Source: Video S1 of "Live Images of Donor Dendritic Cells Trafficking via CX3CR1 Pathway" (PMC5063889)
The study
The authors transplant hearts from CX3CR1-GFP/+ donor mice (B6 background) into the abdomen of fully mismatched BALB/c recipients. They image donor cells in the living, isoflurane-anaesthetised recipient at 3, 24 and 72 h after transplant, in the beating graft and in lymphoid tissues.

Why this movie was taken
It is the 24 h recording of the cardiac graft. Green is GFP driven by the CX3CR1 promoter, used to mark donor dendritic cells and their precursors. Red is presumably the TAMRA-dextran injected intravenously as a blood pool tracer; the colour is not stated for this movie. Imaging used a custom video-rate confocal microscope with a 1 mm lens probe; a suction tube steadied the tissue, but some motion artefact may remain. Maximum imaging depth is about 100 µm. Single panel, 75 frames; no clock or scale bar is visible in the supplied frames, and frame interval and scale are not given.

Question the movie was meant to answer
What do GFP+ donor cells look like in the graft 24 h after transplant, and do their shape or position change during the recording?

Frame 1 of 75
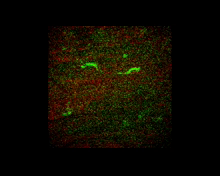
The donor heart carries its own resident myeloid cells into a mismatched recipient, and those cells are being watched here 24 h after transplant in the beating graft. Only donor cells can carry the CX3CR1-GFP reporter, so infiltrating recipient leukocytes are invisible. The promoter is active in dendritic cells and their precursors, but in mouse heart it is also active in monocytes and many resident macrophages, so GFP alone does not settle identity. In healthy myocardium such cells lie between muscle fibres and capillaries, sampling their surroundings with processes. In other transplant studies, donor dendritic cells leave the graft for lymphoid tissue, where their foreign MHC can prime recipient T cells. The movie asks whether the cells still in the graft reshape or move.

At the start, two strongly GFP-positive cells are stretched into slender, curved bodies with tapering ends, lying roughly parallel, probably fitted into the narrow spaces along muscle fibres or vessels. A smaller, rounder profile nearby and dimmer ones elsewhere may be compact cells or parts of cells crossing the thin optical plane. The presumed dextran is patchy and outlines no clear vessel, so I cannot place these cells inside or outside the circulation. An elongated shape fits either a settled or a crawling cell; one frame cannot separate them.

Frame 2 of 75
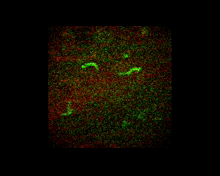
The donor cells are holding their places in the graft. Both elongated cells keep their curved bodies and their spacing, and the compact cell beside them also stays put. This argues against cells carried freely in the blood, but not against cells adhering to a vessel wall or crawling slowly, especially as the frame interval is unknown.

The GFP-positive cell lying apart from this group now shows more of its form: a short body with a thin arm rising at a steep angle. Faint GFP already marked that arm's course in the first frame, so the cell probably did not just grow it. The cell itself has hardly shifted and the arm is dim enough for chance image noise to hide or reveal it, so noise is the simplest explanation, with a slight change of depth as an alternative. The angular, possibly branched outline would suit a tissue-resident dendritic cell or macrophage. The small changes at the tips of the elongated cells are within the noise and do not show processes extending or retracting.

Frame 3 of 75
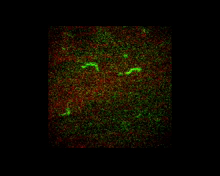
The donor cells are still holding their positions in the graft, with no crawling or clear reshaping over this interval. The lone cell's thin arm has faded again while its angular body remains. The elongated cells have moved by almost nothing and the lone cell by only a little, so neither tissue motion nor retraction is needed to explain the fading; the arm is dim enough for image noise to hide it in a single frame.

One of the two elongated cells now shows a GFP gap near one end, leaving a dim spot in line with the main body. That spot lies where the cell's tapering end was in the last frame, so nothing has travelled. The cell probably has a narrow, faint neck that is lost in the noise here or dips out of focus, though a second small cell touching its tip would look the same; a single dim gap is not evidence of fragmentation. The other elongated cell keeps its arch and bent end, as expected of a cell held in place by adhesion or by the surrounding muscle and vessels.

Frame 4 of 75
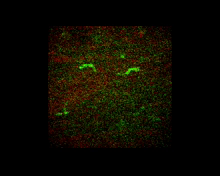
The graft tissue has shifted abruptly, carrying its donor cells with it. All the main cells move the same way within one frame, and the presumed dextran pattern goes with them. Cells crawling independently would not move in step like this, so the heartbeat or breathing, incompletely damped by the suction tube, is the likely cause. The shift is uneven: the arched, compact and distant lone cells move by roughly a seventh of the arched cell's length, but the other elongated cell moves only a little over half as far. The muscle around the cells is therefore probably being stretched as well as carried, while the cells keep their order, as expected if they are held in the tissue or stuck to vessel walls.

Faint GFP now bridges the gap between the less displaced elongated cell and the dim spot at its tip, which favours a single cell with a thin neck over two touching cells, though the bridge is close to the noise. The lone cell now looks broken into two bright parts with a trace of its arm above. Since the tissue has just moved, stretching or a changed optical slice through a branched cell explains this better than rapid remodelling.

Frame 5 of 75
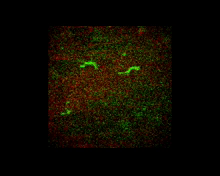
The tissue springs most of the way back from its abrupt shift, and the donor cells return with it. The arched and compact cells recover most of the sideways displacement and overshoot slightly in the other axis, the sinuous cell makes a smaller return, and the lone cell follows. A full out-and-back movement within two frames is what contracting or breathing tissue would do to anchored cells, not what crawling cells do.

The donor cell with the dim spot at its tip now looks like one long, sinuous cell. GFP runs unbroken from its thick end through the narrow neck to that spot, which strongly favours a thin tail over two touching cells. The far tip has hardly moved relative to the body and is no brighter than before, so the tail did not grow; its faint neck has only become easier to see. The tail could be a process of a settled dendritic cell or macrophage, or the trailing end of a crawling cell; without net travel, the movie cannot tell which.

The lone cell's two parts have rejoined as the tissue returns, so the break was probably a passing effect of the movement. An isolated GFP spot above it lies along its former arm, so it is probably the arm's tip, although a separate small cell remains possible.

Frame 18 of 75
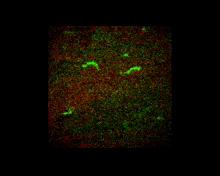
The donor cells remain anchored in the graft through three more cycles of abrupt tissue displacement and return, about four frames apart (frames 8–9, 12–13 and 16–17). Both elongated cells, the compact cell and the distant lone cell come back to nearly the same spacing and share one small offset. This does not rule out crawling. If each cycle is a heartbeat, at about 470 per minute in isoflurane-anaesthetised mice (PMC11004241), the interval lasts under half a second; even if each is a breath it lasts about two seconds. Leukocytes in heart tissue crawl at about 7–10 µm per minute (PMC7010807), too slowly to travel far in that time.

At frame 8 the lone cell is displaced before the others, and at frames 13 and 17 it is already further back. The microscope builds each image line by line, so it probably catches the lone cell slightly later in the same movement.

The sinuous cell's tail looks like a faint, separate tip and the lone cell's arm has almost vanished. Both are dim structures that vary from frame to frame by about as much as noise, and the tail tip lies as far from the body as before, so this is not evidence of retraction. Faint GFP spots near the field's edges flicker too, so they do not show cells arriving.

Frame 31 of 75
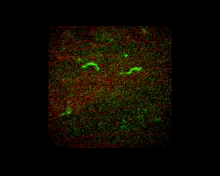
The donor cells are still held in the graft 24 h after transplant, and the tissue keeps moving in its rhythm around them. Displacements come near frames 20, 24 and 28–29. At frame 24 the lone cell and the faint cells at its level jump aside while the arched, sinuous and compact cells are still at rest, and all are back by the next frame. This fits a brief movement caught only in the part of the image scanned later, rather than the lone cell crawling by itself. The compact, arched and sinuous cells return to their usual spacing afterwards, which argues against visible crawling in this short interval.

Between movements the tissue also sits slightly to one side through frame 27, with all the main cells offset together, then settles back by frame 30. A slower shared shift like this could be breathing or a slow shift under the probe.

The sinuous cell has a step-like bend between its thick end and its tail. The bend looks sharper in some frames, but its steepness over the last few frames is no different from earlier ones, so the cell has not visibly reshaped. The lone cell's upright arm is only faintly traced, though it was clear at frame 21. A faint GFP spot just beyond one end of the arched cell stays above its surroundings despite flickering, so it is probably a standing structure rather than a new process or an arriving cell.

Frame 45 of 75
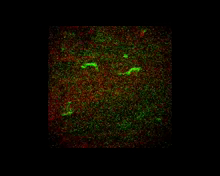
The donor cells are still lodged in the graft while the tissue beats around them at its most regular, displacing them near frames 32, 36, 40 and 44. The arched cell flattens somewhat when the tissue is displaced and regains its curve on return, so the movement appears to bend the anchored cells as well as carry them. At frame 35 the lone cell again moves one frame ahead of the arched, sinuous and compact cells, as expected if it is scanned later in the same movement. Each cell returns to its place, so there is still no evidence of crawling.

The sinuous cell keeps its step-like bend, which varies from frame to frame only within the noise, and its tail still ends about as far from the body as before, with no sign of retraction.

The lone cell now shows faint GFP along its upright arm from the angular body to the tip, further support for the isolated spot being part of this cell. A branched cell that keeps its place would suit a tissue-resident dendritic cell or macrophage, though GFP cannot choose between them.

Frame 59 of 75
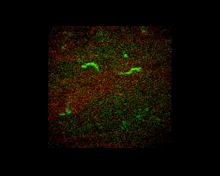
The donor cells remain lodged in the graft, with no lasting change in shape or position. The arched cell now looks rounded, but it flattens during tissue displacements and rounds again afterwards. A change this brief and reversible fits contracting or breathing tissue bending an anchored cell better than the cell remodelling itself. The sinuous cell's tail is again continuous with its body, as it has been before; its comings and goings are close to the image noise and do not follow the tissue cycle clearly.

The lone cell's sideward extension reaches slightly farther out and is split from the body by a gap, while the arched and sinuous cells have not moved. The lone cell led the others at frames 47 and 51, and its gap opens with the displacements, so this frame probably catches only part of the next movement, in the part of the image scanned later. The muscle does also deform unevenly, but the evidence is different: the sinuous cell is displaced only a little over half as far as the arched cell, although the two are scanned at nearly the same moment. Faint GFP patches on the far side of the field return near the same places, perhaps from donor cells lying deeper, and do not show arrivals.

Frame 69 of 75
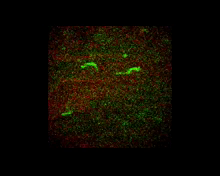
The donor cells are still lodged in the graft near the end of the recording, with no lasting change in shape or position. The tissue is just finishing another cycle: in the previous frame the arched and sinuous cells were still clearly displaced while the lone cell was already part of the way back. The arched and sinuous cells now sit slightly short of their resting places and the lone cell has fully returned. The small opposite offsets since frame 59 therefore fit cells sampled at different moments of a shared movement, not cells crawling apart.

The lone cell now looks like a short bar, because GFP along its upright arm is diffuse. That GFP has not gone; it is about as strong as in a typical frame, and the arm was clear just one frame earlier. A myeloid cell rounding up to migrate would be expected to stay compact, so the arm has probably not been withdrawn. The sinuous cell's faint neck likewise seems to part and rejoin within the noise while its tail keeps its reach. The cells are probably held by adhesion or by surrounding tissue, but this stability does not reveal whether they are dendritic cells or macrophages, or whether they would leave the graft later.

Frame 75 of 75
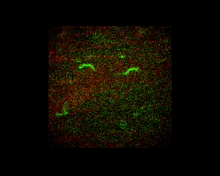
The donor cells end the recording still lodged in the graft, so the movie shows no lasting change in shape and no net migration. The last displacement occurs within a single frame and carries every main cell the same way: the lone cell moves farthest, the arched and compact cells nearly as far, by about a fifth of the arched cell's length, and the sinuous cell about half as far as these. A graded, abrupt shift like this fits muscle stretching unevenly around anchored cells, not crawling.

The lone cell shows its angular body with the upright arm attached, so its bar-like look at frame 69 was not rounding up. The sinuous cell's tail is faint in this displaced frame, but it stayed bright through displacements such as the one at frame 68, so a slight tilt or noise explains the fading better than withdrawal. The faint GFP spot beyond the arched cell keeps returning at the same place, so it is probably a standing, deeper cell or process.

Elongated and branched anchored cells suit resident dendritic cells or macrophages, but adherent monocytes remain possible. The whole movie spans only about 19 tissue cycles, probably seconds, so ordinary crawling or later departure cannot be excluded.

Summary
A transplanted heart brings donor myeloid cells into a mismatched recipient. At 24 h, this field contains two elongated CX3CR1-GFP cells, a compact profile, an angular cell with an upright arm, and fainter profiles. All four main profiles stay from frame 1 to frame 75, probably held by adhesion or surrounding tissue. Abrupt displacements lasting about one frame recur every 3.9 frames, about 19 cycles in all, and the cells return each time, as expected if contracting or breathing muscle carries them. Small slower offsets shared by all cells (frames 14–27, 33–34, 53–54, 60–62) are added to this rhythm. Between displacements, the spacing of the cells changes from the early to the late frames by no more than about 1% of the arched cell's length, so there is no measurable net migration. Two changes follow the tissue cycle: the arched cell flattens and a gap opens in the lone cell. The lone cell's arm also dims modestly in displaced frames, whereas the sinuous cell's tail flickers by about as much as image noise. None of these changes lasts, although small protrusive movements could be hidden.

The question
The movie answers partly. At 24 h the GFP-positive donor cells include slender curved forms, a compact profile and an angular, apparently branched cell (frames 1, 18, 59, 75). Their positions show no lasting change, and their average shapes in the first, middle and last thirds nearly match, so active remodelling is not shown. In the study's 72 h recording a rounded GFP-positive cell moves clearly across the field within a similar number of frames, so movement that large would have been seen here. The recording is probably short, however. If each cycle is a heartbeat, at about 470 per minute in isoflurane-anaesthetised mice (PMC11004241), it lasts about 2.5 s; even if each is a breath, at about 104 per minute in the same study, it lasts about 11 s. Leukocytes in heart tissue crawl at about 7–10 µm per minute (PMC7010807), so ordinary crawling would cover less than 2 µm. GFP alone cannot separate dendritic cells from macrophages or monocytes, and the presumed dextran does not place cells inside or outside vessels.

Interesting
1. The rhythm probably continues through the apparently missed displacements. At frame 24 the lone cell and faint profiles at its level move while the arched cell does not, and near frame 59 the lone cell moves weakly alone. Line-by-line scanning would catch a brief movement in only part of the image. Confidence is high for the rhythm and for the scanning effect at frame 24, moderate for frame 59, and low for heartbeat over breathing, although 3.9 frames per cycle would be a plausible heart rate at ordinary video rate. Graft ECG and breathing traces with timestamped frames would test it.

2. Neighbouring cells are displaced unequally: the sinuous cell moves a little over half as far as the arched cell in a typical cycle. They are scanned at nearly the same moment, so scanning alone cannot explain this. Local muscle strain or depth may differ, so cells could experience different mechanical loads. Confidence is high for the inequality, low for its cause. Faster imaging with fixed tissue landmarks would test it.

3. The two elongated cells share a long axis, while the lone cell is angular. Muscle fibres or capillaries may guide some cells, or the forms may be different myeloid types. Confidence is low with so few cells. Volume imaging with vessel and muscle labels, then staining for CD11c, MHC II, CD64 and CCR2, would test both.

